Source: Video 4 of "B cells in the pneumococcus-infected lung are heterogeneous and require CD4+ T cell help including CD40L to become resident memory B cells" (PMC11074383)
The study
The authors infect mice in the lung with Streptococcus pneumoniae serotype 19F, twice, one week apart, let them recover for about four weeks, and study which B cells are in the lung, where they sit and which signals they need.

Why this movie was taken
It is live ex vivo confocal imaging of the lung surface of a recovered CD19-Cre PZTD reporter mouse, 24 h after challenge into the airway with serotype 3 pneumococcus. The heart-lung block is in a transparent artificial ribcage with controlled ventilation and circulation. TdTomato (magenta) reports cells that are CD19+ and PD-L2+, taken as memory B cells. The paper's stills also show vessels with a blue dextran; only magenta is seen in the frames checked here. Single panel; about 30 min of recording, stated to play at 100x speed; frame interval not given. Scale bar 30 µm. No printed clock or condition label; the condition is inferred from the file number.

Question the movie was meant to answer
How do the TdTomato+ cells behave in the lung one day after challenge, in position and in shape?

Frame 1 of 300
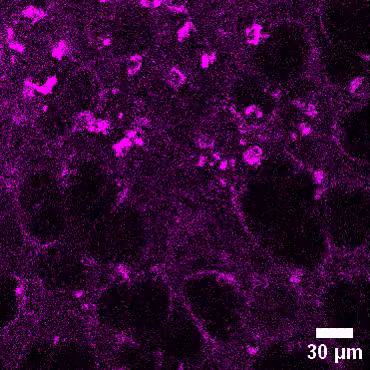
The system is a mouse lung kept ventilated and perfused outside the body, where resident memory B cells live in tissue built for gas exchange. Air-filled alveoli appear as dark spaces, mostly 30-50 µm across in this section, with one scalloped, enlarged airspace of about 55 by 90 µm; thin, faintly signalling septa that carry capillaries in life separate them. After earlier 19F infections, B cells can persist in lung tissue. In influenza-immune mouse lungs, such cells roam little at rest, then move faster and gather at infected sites within 24 h of rechallenge (PMC9044924). The serotype 3 challenge has a different capsule, so any antigen-specific recall probably depends on shared, non-capsular antigens. The recording asks whether TdTomato+ cells, reporting CD19 and PD-L2 expression, patrol, settle or change shape a day after challenge.

At the start, these cells are scattered and locally clustered in the denser tissue, where few open alveoli are visible; some border airspaces, including two bright bodies on the wall of the enlarged alveolus. This crowding may reflect local infiltration, but the depth of the optical plane could also explain it. Many bodies are 10-15 µm wide; some are compact, others irregular, lobed or ring-like. The rings could be cytoplasm around a dim nucleus or vacuole, and autofluorescent macrophages could contribute. Irregular outlines are compatible with crawling, but one frame cannot show motility.

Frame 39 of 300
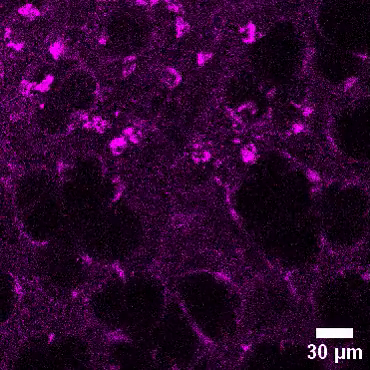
The TdTomato+ cells are staying put. Over roughly 4 min, if the frames span the 30 min evenly, cells and alveolar walls shift together by about 3-5 µm, so this is tissue movement; against the surrounding tissue, cells typically shift by only about half a micrometre. In lymph nodes, B cells typically crawl several micrometres per minute, and a cell at that pace would have left its place. Retention by adhesion or local chemokines could hold them, but neither is shown.

Some cells change outline in place. Next to the ring-like cell on the upper edge of the enlarged alveolus, scattered bright pieces come closer together and begin to join, while a curved cell in the lower part of an upper airspace thins into a narrower arch. Cortical remodelling or membrane probing could do this, but so could a small focus shift: rounded airspaces among the upper-left cells, barely visible at first, are now clearer, which favours optical depth as part of the apparent crowding noted earlier. The ring-like cell itself keeps a dim pocket under a thin rim.

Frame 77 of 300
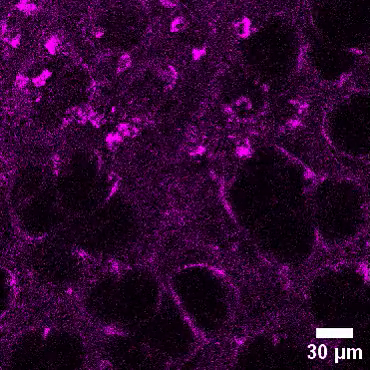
The TdTomato+ cells are still held in place, even through a sudden jerk of the lung. Over roughly another 4 min, cells and alveolar walls shift together by about 5-6 µm, and nearly 4 µm of this comes in one step of about 6 s, some 4.7 min in. The whole field jumps at once, so the lung or its mount moved, not the cells. Apart from this, cells typically shift by about half a micrometre against the tissue, so crawling is not needed; their anchor remains unknown.

Some outlines change. The scattered pieces beside the enlarged alveolus become one lobed body, an irregular cell near the top becomes hollow, and the arch curls toward a ring. The cell on the upper edge of the enlarged alveolus keeps its dim pocket, so at least this hollow is a lasting feature, perhaps a nucleus or vacuole. The second bright body on that alveolus fades into the wall, which becomes a clearer line, and one rosette-like body in the left-hand cluster dims, as slow sinking out of focus would produce. The upper-left airspaces sharpen, then fade again, so changing depth or inflation remains a serious alternative to active remodelling. No cell visibly divides or leaves.

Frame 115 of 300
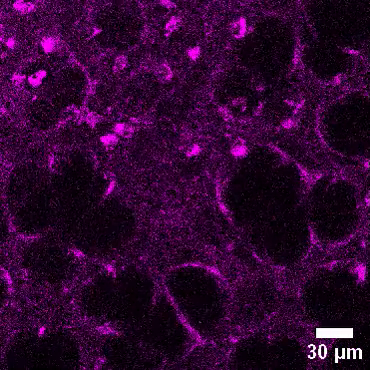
After roughly 11 min in total, the TdTomato+ cells still hold their positions, which fits anchored cells better than patrolling ones. Cells and septa drift together smoothly by about 3-4 µm, and recognisable cells keep the same neighbours, with only about half a micrometre of relative displacement.

The hollow cells largely stay hollow. The cell on the upper edge of the enlarged alveolus still carries a dim pocket beneath a thin rim, and the cell near the top keeps a faint centre, though ragged and elongated. A lasting hollow suggests a dim nucleus or vacuole, seen in roughly the same section. The arched cell in the upper airspace dims in place. Membrane ruffling could contribute to the ragged edges, but a slowly changing optical section explains much of this.

The alveolar walls meanwhile gain signal: the left wall of the enlarged alveolus and the upper-right and upper-left walls brighten steadily. An upper-left airspace stays visible, with the paired bright cells at its margin, a faint septum near them and dim rosette fragments along its lower wall. Part of the apparently solid, cell-rich region is therefore septal tissue beside or over alveoli, probably not one continuous infiltrate. A shift in the imaged plane could account for both the fading fragments and the brightening walls.

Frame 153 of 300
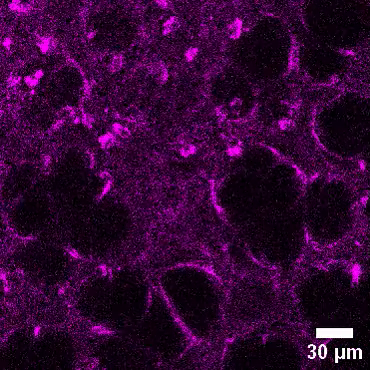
About halfway through, some 15 min in, the TdTomato+ cells remain at their posts. The tissue drifts almost evenly, by about 3-4 µm at the upper-left cells, the wall of the enlarged alveolus and the lower septum alike. Cells follow it to within about half a micrometre, so no crawling is needed to explain where they are.

An alveolus near the upper right gains a sharper, brighter margin and keeps it. The distances between landmarks have not grown since the start; across the long axis of the drift they have shrunk by about 2%. Rising inflation should spread the landmarks apart, so a deeper optical section explains the clearer airspaces better. The arched cell lies inside the lower part of a small airspace and closes into a smaller ring, as sectioning a rounded cell nearer its end would produce. A macrophage in that airspace is a possible alternative. The cell on the enlarged alveolus slowly becomes more compact as its pocket closes toward a point, whereas its left-hand neighbour becomes a lobed crescent. This could be cortical remodelling, but no cell sends out a sustained leading edge, divides or leaves.

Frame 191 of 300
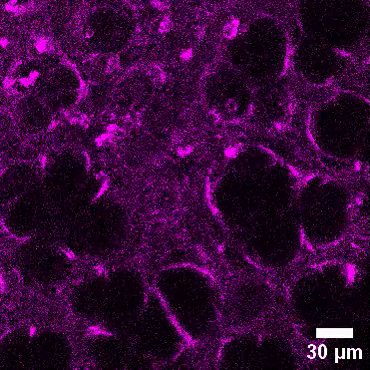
The TdTomato+ cells still stay with their tissue while the alveolar walls around them become clearer. About 19 min in, airspaces in the apparently dense upper region are better outlined mainly because their rims brighten; the lumens themselves hardly darken, apart from a faint one next to the arched cell's airspace. Landmarks do not spread apart, so a deeper optical section fits better than rising inflation; air refilling a collapsed or fluid-filled alveolus is possible but not shown. This further weakens the case for a continuous infiltrate there.

Of the upper-left pair, the outer body dims while the lobed one stays bright within its own small dark space, set off from the larger airspace by a thin septum. The pair has not merged. The lobed body moves only with the nearby wall, by about 3-4 µm, so it has probably not crawled in. The central ring, now closed and about 8 µm wide, likewise lies within an airspace. Both could be cells on a wall seen face-on, B cells in the lumen, or autofluorescent alveolar macrophages; their stillness does not exclude macrophages, since many mouse alveolar macrophages are sessile (PMC12890529).

Beside the enlarged alveolus, the compact cell persists, while a cell to its upper right dims in place, compatible with leaving the focal plane.

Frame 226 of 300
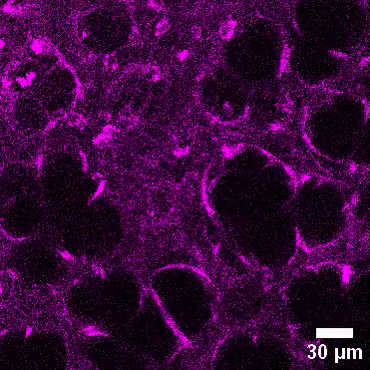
About 22-23 min in, the TdTomato+ cells still travel only with their tissue, but one gives a clearer hint of changing shape while anchored. The previously compact cell on the upper edge of the enlarged alveolus broadens along the wall into a wedge, from about 12 to 17 µm, while its left side stays near the same piece of wall. It could be spreading along the septum, through adhesion and actin-driven protrusion. However, the same alveolus also gains a thin inner contour along its left wall and deeper notches, so a new optical section through a curved septum could widen the cell too.

The upper airspaces themselves hold nearly steady: their lumens are about as dark as before, while their walls brighten a little further. Cells and walls drift together by about 3 µm, without spreading apart, so there is no sign of a change in inflation over this interval. The lobed body inside its small space keeps its place, while the central ring fills into a dim spot; neither is identified.

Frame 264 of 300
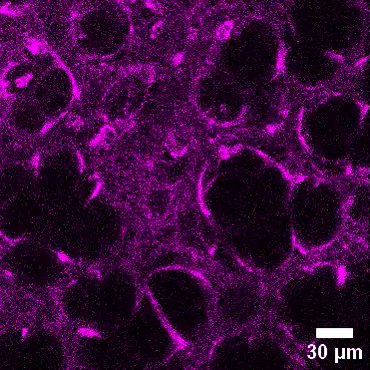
About 26 min in, more airspace comes into view around TdTomato+ cells that still do not travel. The upper airspaces all darken together during this interval, and in the apparently solid centre faint round spaces with rims emerge gradually, about 20-25 µm across, with another above the lower arched septum. The optical section could be reaching deeper alveoli, or small, partly collapsed ones could be filling; landmarks do not spread apart, which favours depth. Vessel lumens cannot be excluded for the smallest rings. Either way, little of this tissue now looks like a continuous infiltrate. Cells and walls again move together, by about 3-4 µm.

The wedge on the enlarged alveolus becomes a compact body with a thinner, lumpy extension along the wall. Its overall span is about 20 µm, but the extension's brightness fluctuates, so steady spreading is not supported; two touching cells are also possible. The nearby crescent now borders one of the emerging spaces, which opens beneath it, and the lobed body in the upper-left airspace shows a dim centre. That body's persistence inside its own dark space keeps a macrophage plausible.

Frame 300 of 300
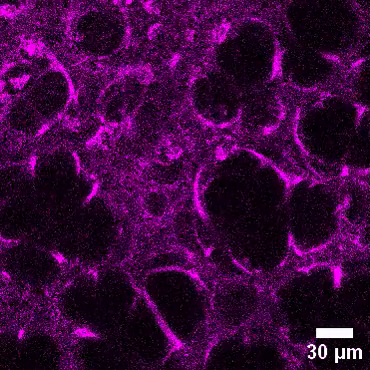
By the end of the recording, about 30 min, the TdTomato+ cells remain in place, consistent with anchored cells that did not patrol over this period. Cells and septa drift together by another 3 µm or so, and I see no division or departure.

The cell on the enlarged alveolus is again mainly compact as its lumpy extension dims, arguing against sustained spreading. Below the paired upper airspaces, a compact spot lengthens into a crescent as an adjoining lumen gains an outline. The cell may be flattening on that wall, but a changing section through it would look the same.

In the upper left, the lobed body still lies in its own small dark space, divided from the larger airspace by a thin septum and clear of most of the rim around it. It may be a luminal cell, such as a macrophage, or a B cell on a wall out of the plane. The longest wall arcs, around 50 µm, have brightened gradually through the recording and are now as prominent as many compact bodies. They may be autofluorescent septal fibres or several flattened cells, not single B cells. Stable position is therefore clearer than active reshaping.

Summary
This ventilated, perfused lung holds CD19+ PD-L2+ reporter cells within and between the alveolar walls, one day after challenge. Resident memory B cells kept near airspaces would be well placed to meet returning antigen, but this movie does not show that response. Over about 30 min, if the frames are evenly spaced, recognisable cells kept their neighbours. Cells and septa travelled together by roughly 22-33 µm, mostly as a smooth drift of about 1 µm per minute, with one jerk of nearly 4 µm at about 4.7 min. Against the tissue, cells typically shifted by only about half a micrometre in 4 min. Several hollow cells stayed hollow for many minutes, scattered pieces beside the enlarged alveolus became one lobed body by about 8 min and then a crescent, and an arched cell in an airspace closed into a shrinking, dimming ring. Upper airspaces, some faintly visible from the start, became clearer early and again at 23-26 min, when small round spaces also emerged in the centre. Throughout, many compact bodies dimmed while wall-hugging arcs brightened about two-fold. Landmarks drew together by about 3% along one axis instead of spreading, so a deeper optical section explains this better than rising inflation; it need not mean that round cells flattened. A cell on the enlarged alveolus widened near 22-23 min but was again mainly compact at the end. I saw no division or departure.

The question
The movie answers this partly. For position, the answer is clear for the cells that can be followed: frames 1, 77, 153, 226 and 300 show them keeping their places relative to septa and neighbours, and sustained crawling at 1-2 µm per minute would have been detected. Slower movement, or movement in depth, could be missed. This differs from influenza-immune lungs, where resident memory B cells doubled their speed and travelled further within 24 h of rechallenge (PMC9044924). For shape, cells look compact, lobed, hollow or elongated along walls, and several outlines change (frames 77, 153 and 226). Active reshaping is unproven because the imaged section changes too. In a companion recording of a lung without the new challenge (Video 1), one cell moves away from a neighbour by about 10 µm in some 5 min, which I did not see here; Video 3, also challenged, is as still as this one. With so few fields, neither stillness nor shape can yet be attributed to challenge.

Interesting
1. Compact bodies dominate the early, shallower-looking view, while wall-bound arcs dominate later; Video 3 shows arcs brightening too. Reporter cells may occupy different niches at the pleura and deeper septa. Confidence is low to moderate, since depth is inferred and the arcs may not be cells. Test with volume imaging at fixed airway pressure and a pleural marker.

2. Some arcs reach about 50 µm, too long for a typical single B cell. They could be several flattened cells, other reporter-expressing cells or autofluorescent septal fibres. I am fairly confident they are not single B cells, but unsure of their identity. Test with reporter-negative lungs, second-harmonic or spectral imaging, and staining for CD19 and TdTomato.

3. The lobed body and the arched, later ring-like cell in the upper airspaces lie in dark spaces for most of the recording. They could be luminal macrophages, perhaps autofluorescent, or B cells on a wall seen face-on. Staying still does not separate these, because many alveolar macrophages are sessile (PMC12890529). Confidence is low. Test with Siglec-F and CD19 labelling, a septal marker and fast z-stacks.

